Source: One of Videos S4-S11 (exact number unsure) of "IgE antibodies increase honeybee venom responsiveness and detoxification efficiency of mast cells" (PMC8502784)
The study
The authors activate cultured mouse or human mast cells, collect the fluid containing what they release (supernatant), and test whether it changes the toxicity of honeybee venom to other cells, and whether heparin or proteases matter.

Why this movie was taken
It belongs to the venom toxicity tests on mouse 3T3 fibroblasts. Venom was added untreated, or after mixing with mast cell supernatant that was itself untreated or pre-treated with protamine (a heparin antagonist) or protease inhibitor; which condition is shown here is unsure. Imaging began immediately after venom addition. Green is Fluo-4, a calcium dye loaded into the fibroblasts; turquoise is To-Pro-3, a viability dye that stains the nuclei of dead cells. Single panel, merged confocal fluorescence; 163 frames, printed clock 0 to 59 min. Scale bar 50 µm.

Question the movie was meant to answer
Do the fibroblasts survive the venom under this condition, and if not, when do the changes occur and in how many cells?

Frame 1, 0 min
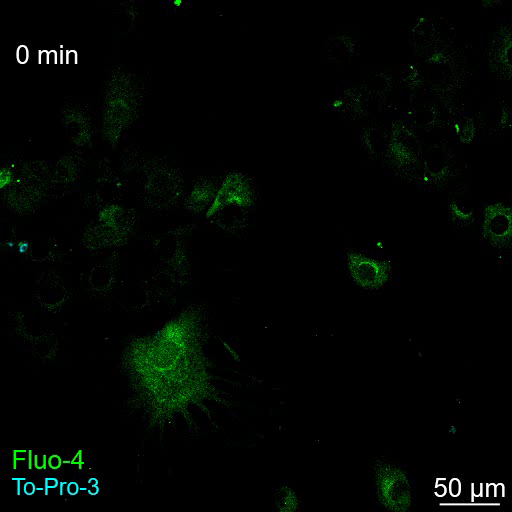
The fibroblasts are alive at the outset, with plasma membranes that still exclude To-Pro-3: no intact fibroblast nucleus is stained, and the few marked specks, only several micrometres across, are probably debris from earlier deaths. Pumps in a healthy fibroblast hold cytosolic calcium roughly ten-thousand-fold below the level outside, and the low Fluo-4 signal in most cells fits that resting state. One broad, spread cell with thin processes at its edge is brighter, but Fluo-4 is not ratiometric, so it may hold more dye, more calcium or simply more cell volume in the focal plane. Several cells show signal around a darker nucleus, probably dye partly trapped in organelles.

Honeybee venom attacks this barrier. Its main peptide, melittin, is known to permeabilise membranes, and phospholipase A2 cleaves their lipids. Calcium influx should therefore raise Fluo-4 first; larger lesions would let Fluo-4 leak out and To-Pro-3 reach nuclear DNA. Mast cell proteases could degrade venom peptides, while heparin, being strongly anionic, could bind cationic melittin or support the proteases stored with it. The movie tests whether the membranes hold under this unidentified condition. Venom has just been added, so this frame cannot yet show protection.

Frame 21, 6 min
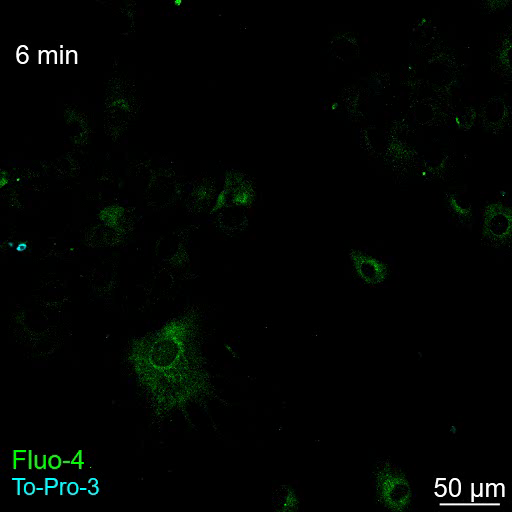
Nearly all fibroblasts still exclude To-Pro-3 after six minutes with venom; only one nucleus in the upper group is beginning to stain, at the limit of detection. That may be the first small membrane lesion. A stained body drifting past between about 0 and 3 min is much smaller than a nucleus and is probably debris.

None of the cells shows the sustained Fluo-4 rise expected from large calcium entry, but the bottom cell brightens by about 70% within a minute at 2 to 3 min, then declines. This is probably a brief calcium rise the cell can still pump back down, although it also changes shape slightly.

Otherwise many cells dim gradually. In the large spread cell, nuclear signal falls by about 70% and the surrounding ring by about 40%, so the nucleus becomes a dark disc. Soluble Fluo-4 diffuses into the nucleus, whereas dye trapped in the ER and nuclear envelope stays put, so this cell may be losing free dye or lowering its cytosolic calcium. The dimming need not mean venom damage: in a sibling movie where no fibroblast took up To-Pro-3 all hour, Fluo-4 also faded steadily. Bleaching or dye export probably contributes. Survival so far could mean blunted venom or simply a delay.

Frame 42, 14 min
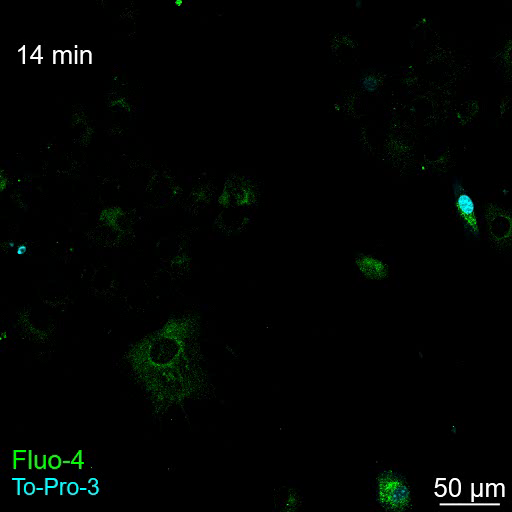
The venom delay is over for a few fibroblasts, whose plasma membranes now let To-Pro-3 reach nuclear DNA. In the cell near the right edge, nuclear stain appears faintly at about 7 min, builds slowly, then jumps between 13 and 14 min. This suggests small lesions that later widened or multiplied, rather than a single rupture. The bright nuclear spots are probably chromocentres, the compact AT-rich DNA typical of mouse nuclei. Its cytoplasmic Fluo-4 turns brighter and granular only after staining begins, so calcium rise did not clearly come first here; the granules probably mark dye in calcium-loaded or fragmenting organelles.

Two more nuclei stain weakly, one in the upper group and one in the bottom cell, where Fluo-4 also brightens. The isolated central fibroblast loses its dark nuclear outline and becomes more compact without To-Pro-3; it may be contracting, or calcium-bound dye may be filling its nucleus. Most fibroblasts, including the large spread one, still exclude To-Pro-3, so sensitivity varies, and background death remains possible.

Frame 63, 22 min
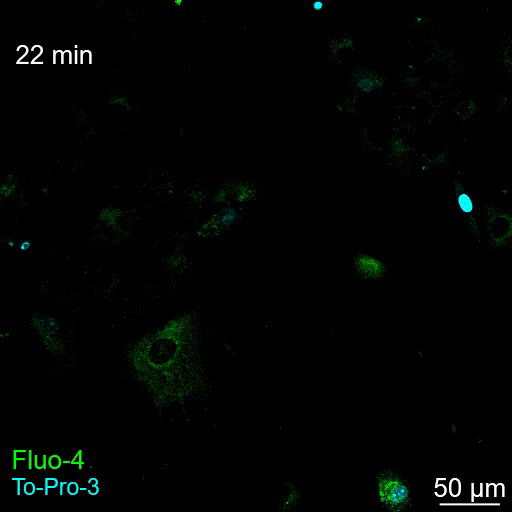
Venom damage is spreading to individual fibroblasts rather than sweeping the layer. To-Pro-3 now reaches two more nuclei: one in the lower-left cell, whose chromocentres begin to show at about 16 min, and one in the central pair at about 22 min, bringing the total to five. In both cells Fluo-4 gathers into a brighter, granular patch beside the nucleus, suggesting calcium-loaded organelles and perhaps cell contraction. As before, no clear calcium rise precedes staining.

The right-edge cell goes further. Its nucleus fills with To-Pro-3 by 15 min, then its Fluo-4 granules fade almost completely by 22 min. With the membrane open, calcium recovery is unlikely; the organelles are probably rupturing and losing their dye. The bottom cell keeps its Fluo-4 while nuclear stain builds slowly, so its lesions may be smaller.

The large spread cell and the compact isolated one still exclude To-Pro-3, as do most others. The small, bright round body arriving at the top edge is probably a drifting dead remnant, so I do not count it.

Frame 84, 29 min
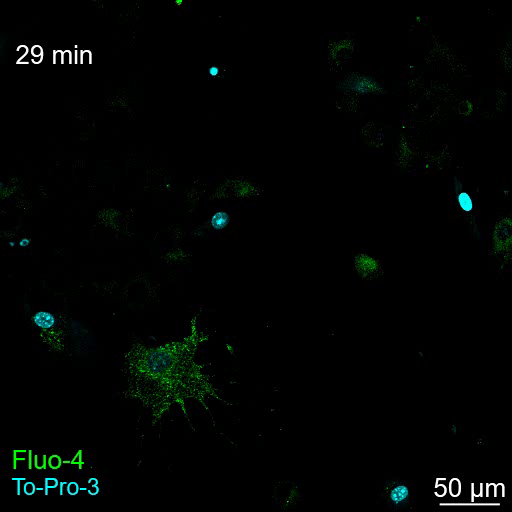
The large spread fibroblast, intact until now, loses its barrier, bringing the clearly stained nuclei to six. Its margin starts pulling in around 23 to 24 min, leaving thin processes that are probably retraction fibres still anchored to the substrate. To-Pro-3 becomes visible in its nucleus at about 25 min, and Fluo-4 turns bright and granular mainly by 28 min. Contraction therefore precedes detectable leakage here, perhaps through calcium-driven actomyosin or failing adhesion, but Fluo-4 shows no clear earlier calcium rise.

Cells damaged earlier follow a similar course at different times. To-Pro-3 jumps in the central-pair cell between 22 and 23 min, and its granules fade by 29 min; the lower-left nucleus jumps between 25 and 27 min. The bottom cell also loses most Fluo-4 by 27 min, so its earlier retention was a delay rather than containment. The weakly stained upper-group cell differs: To-Pro-3 now lies faintly across its cell body as well as its nucleus, possibly bound to cytoplasmic RNA. A faint nucleus at the right edge remains uncertain. The compact isolated fibroblast, also bright at the start, still excludes To-Pro-3.

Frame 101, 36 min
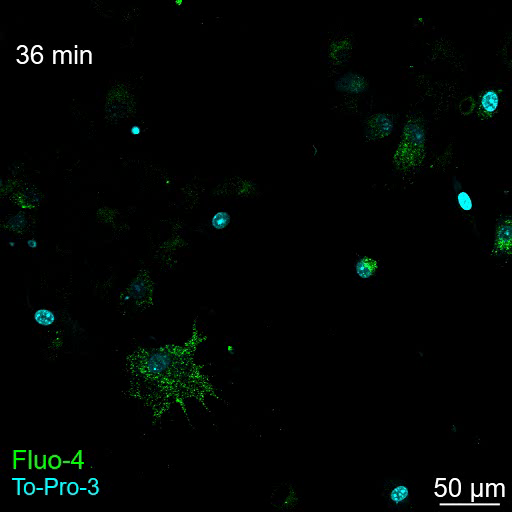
Loss of the membrane barrier is accelerating: at least six more fibroblasts admit To-Pro-3 in seven minutes, bringing the total to about twelve, with two fainter candidates at the left edge. The first six took 29 minutes, so any protection is at best a delay. Lesions have probably accumulated past what repair can manage, though each cell still fails at its own time.

The compact isolated fibroblast switches between 30 and 32 min: diffuse Fluo-4 becomes a granular patch beside a newly stained nucleus. Soluble dye probably leaks out while calcium-loaded organelles keep theirs.

The upper-right fibroblast shows a different order. Its Fluo-4 brightens from 30 min, nuclear stain follows at 32 to 33 min, then jumps by 35 min. Calcium entry may precede larger lesions here, unlike in earlier cells, although contraction into focus could also brighten it. An upper-left cell now has more Fluo-4 without clear nuclear stain. The large spread cell keeps its granules and a weakly stained nucleus, suggesting slower leakage.

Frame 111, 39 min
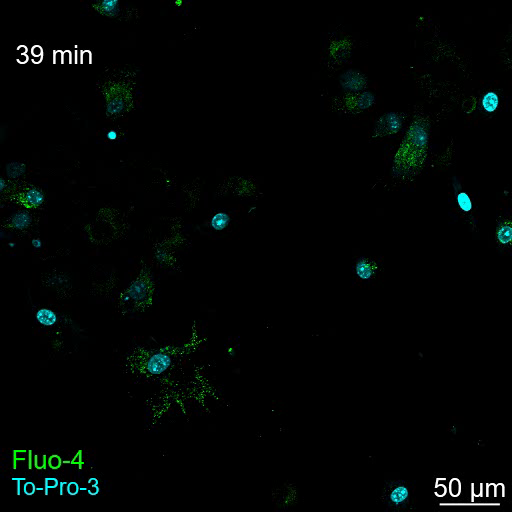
Barrier failure now reaches about half of the roughly forty fibroblasts that could be made out at the start: at least seven more admit To-Pro-3 in three minutes, bringing the total to about nineteen, with two fainter candidates. They include both earlier left-edge candidates, a neighbour in the upper group, a cell at the top edge and the upper-left cell whose Fluo-4 had risen first, by one to two minutes. Small lesions in that cell may have let calcium in before To-Pro-3 entry became visible. Nuclei stained earlier keep their size, so a focus shift is unlikely to have revealed the new ones.

The large spread fibroblast's slow leakage ends. Its nuclear stain strengthens from 36 to 38 min as its Fluo-4 granules begin to thin. The loss is steepest between 38 and 39 min and somewhat greater in the cell body than toward the thin processes. Plasma membrane and organelles therefore seem to worsen together, perhaps as melittin and phospholipase A2 reach further inside, although cell-body thinning is possible.

The compact isolated and right-edge cells also lose granules, supporting organelle failure as a late step. Many dim fibroblasts still exclude To-Pro-3.

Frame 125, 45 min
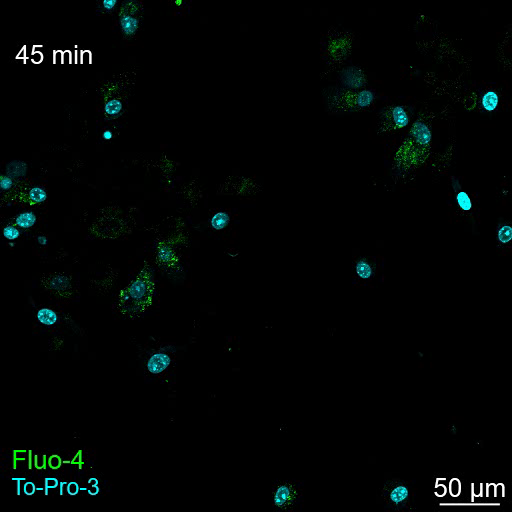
Venom damage is now mostly deepening in fibroblasts already breached, with fewer new failures. About three more nuclei admit To-Pro-3 in six minutes, at the left edge, the bottom and the top edge, and the two faint candidates are now definite, for a total near twenty-four. About forty cells could be made out at the start, so roughly fifteen dim fibroblasts may still be intact. The slowdown probably means that these cells resist longer, rather than that no targets remain.

Leakage still worsens abruptly: nuclear staining jumps in the upper-left cell at 41 to 42 min and in two upper-right neighbours at 43 to 44 min, presumably as lesions widen or multiply. In the central-left pair, Fluo-4 granules brighten while nuclear stain stays weak, fitting calcium loading of organelles through still-small lesions.

The large spread fibroblast loses its last peripheral granules by about 43 min, some 18 minutes after staining began. The new bottom cell goes from diffuse dye to a small granular patch within about four minutes, so the pace differs widely between cells. In one dim central fibroblast the dark nuclear outline is fading, perhaps as free dye enters.

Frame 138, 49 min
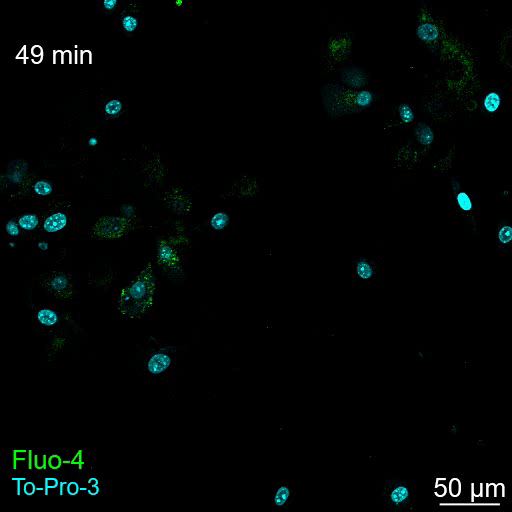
The dim fibroblasts that had held out are now failing too: about five more nuclei admit To-Pro-3 in four minutes, bringing the total to roughly twenty-nine, several of them still faint.

One such cell at the left edge, with almost no Fluo-4, goes from faint nuclear stain at 46 min to strong stain by 48 min. Its central neighbour with the fading nuclear outline stains weakly from about 46 min, as its Fluo-4 brightens. In the upper-right group, Fluo-4 granules and faint nuclear stain appear together at 48 min in a top cell, whose nucleus is clear by 49 min, while a broad neighbour gains Fluo-4 without clear staining. Calcium and To-Pro-3 therefore enter almost together in some cells and apart in others, which probably reflects how fast the lesions grow; contraction into focus could also brighten Fluo-4.

Cells breached earlier lose their granules, notably the upper-left, bottom and an upper-right cell, again suggesting late organelle failure. The central-left pair still keeps its granules.

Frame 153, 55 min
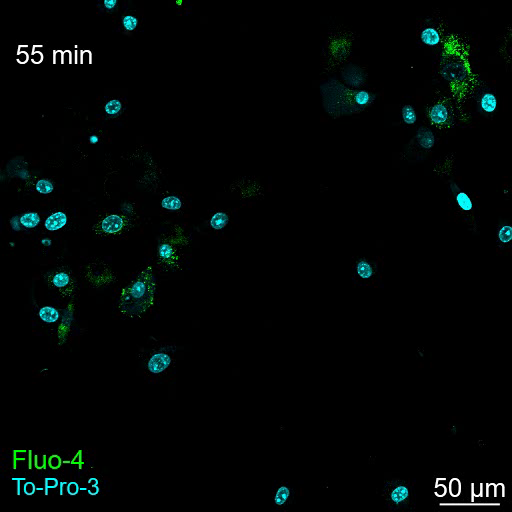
Calcium loading and membrane failure now overlap in the remaining fibroblasts, with about three new breaches bringing the total to roughly thirty-two, several still faint. The broad upper-right cell gives the clearest case for calcium entry running ahead: its Fluo-4, rising since 48 min, becomes intensely granular by 51 to 53 min, while its nucleus shows only faint To-Pro-3 from about 51 min. Its signal also gathers inward, so contraction may add to the brightness. The cell just below it differs, gaining granules and nuclear stain together at 50 to 51 min, then staining strongly by 52 to 53 min.

Weakly stained cells also worsen. A central fibroblast stains clearly with bright granules at 50 min, then loses them by 53 min, compressing breach and probable organelle failure into minutes. Two cells to its left stain much more strongly, one by 53 min and the other by 55 min. The central-left pair keeps some granules, but these are thinning. A spindle-shaped cell at lower left brightens in Fluo-4, with a faintly stained nucleus between its two bright ends by about 53 to 55 min, an earlier stage of the same damage.

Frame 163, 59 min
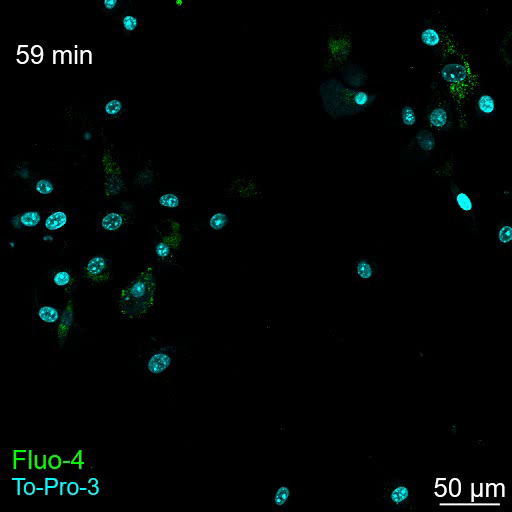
Venom is still breaching the last fibroblasts, with about three more this interval. In the central-left cell that had only Fluo-4, the dye brightens as its nucleus stains faintly at 55 to 56 min; the nucleus is strongly stained by 57 min. A nearly invisible cell above it gains granular Fluo-4 at 58 min and weak nuclear stain by 59 min, probably through calcium loading, and a third cell nearby stains faintly with almost no Fluo-4. The broad upper-right cell now stains clearly and only then loses many granules, again putting organelle failure late. A central fibroblast brightens around a dark nucleus, so it may be taking in calcium while still excluding To-Pro-3.

Most visible fibroblasts therefore do not survive the hour. About 28 nuclei stain clearly and six faintly, out of roughly forty cells that could be made out at the start, with breaches starting at 6 to 7 min and accelerating after 29 min. Death here is slow: in one sibling movie nearly every visible nucleus stained within a few minutes, whereas in another none did all hour. Those movies carry no condition labels, so the intermediate pace fits partial protection but cannot prove it.

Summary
Fibroblasts survive only while their plasma membranes keep calcium low and exclude large molecules. Bee venom attacks that barrier: melittin is known to permeabilise membranes, within a minute in macrophages given the pure peptide (PMC5596576), and phospholipase A2 cleaves membrane lipids. At 0 min the cells held Fluo-4 and excluded To-Pro-3. Many dimmed over the first minutes, as surviving cells also do in a sibling movie, so bleaching or dye export probably contributes. One cell had a brief Fluo-4 rise at 2 to 3 min. The first nuclei stained faintly at 6 to 7 min; five were stained by 22 min, about twelve by 36 min and nineteen by 39 min. The large spread cell retracted at 23 to 24 min, stained at 25 min, and lost its Fluo-4 granules by 43 min. Many dim cells failed later, so that by 59 min about 28 nuclei were clearly stained and six faintly, out of roughly forty cells. A common course was diffuse Fluo-4 becoming granular around the time of staining, stronger nuclear stain, then granule loss. This probably reflects growing membrane lesions, calcium-loaded organelles and finally organelle failure. Each cell followed its own timetable.

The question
Most visible fibroblasts do not survive the hour. The movie answers survival and timing clearly for those cells, but the fraction only approximately, because dim cells were hard to see until they stained. The 0 min frame shows no stained intact nuclei, 22 min a few, 36 min the accelerating phase, and 49 and 59 min widespread staining. Fluo-4 rose before visible staining in only some cells, such as the broad upper-right one (48 versus about 51 min); in others the two came together or staining came first, so calcium entry is not established as the general first step. The condition is unidentified. Among sibling movies, also without condition labels, one shows nearly all visible nuclei stained within a few minutes, one a sweep of death between about 20 and 30 min, and one no deaths all hour. Death here is slower than in the two lethal siblings, which fits weakened venom, but the movie alone cannot say whether mast cell products, heparin or proteases were responsible.

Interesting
1. To-Pro-3 staining often jumps within one or two minutes after slow leakage (right-edge cell, 13 to 14 min; lower-left cell, 25 to 27 min). Repair may be overwhelmed at a threshold. The jumps are fairly sure, the cause is not. Test with dyes of different sizes and by blocking or boosting membrane repair.

2. Fluo-4 granules outlast the diffuse dye, then vanish, by about 18 minutes after staining began in the large cell. Venom may reach organelle membranes late. The sequence is fairly sure in several cells, the organelle identity is a guess. Test with mitochondrial and ER markers, and melittin or phospholipase A2 separately.

3. Two neighbouring upper-group fibroblasts show diffuse To-Pro-3 across the cell body, one from about 22 to 29 min and the other from about 45 min, growing to 59 min, whereas most cells stain mainly in the nucleus. The dye may bind retained cytoplasmic RNA, or these cells may have died differently. The staining is clear, the meaning uncertain. Test with RNase after fixation and an RNA-specific dye.

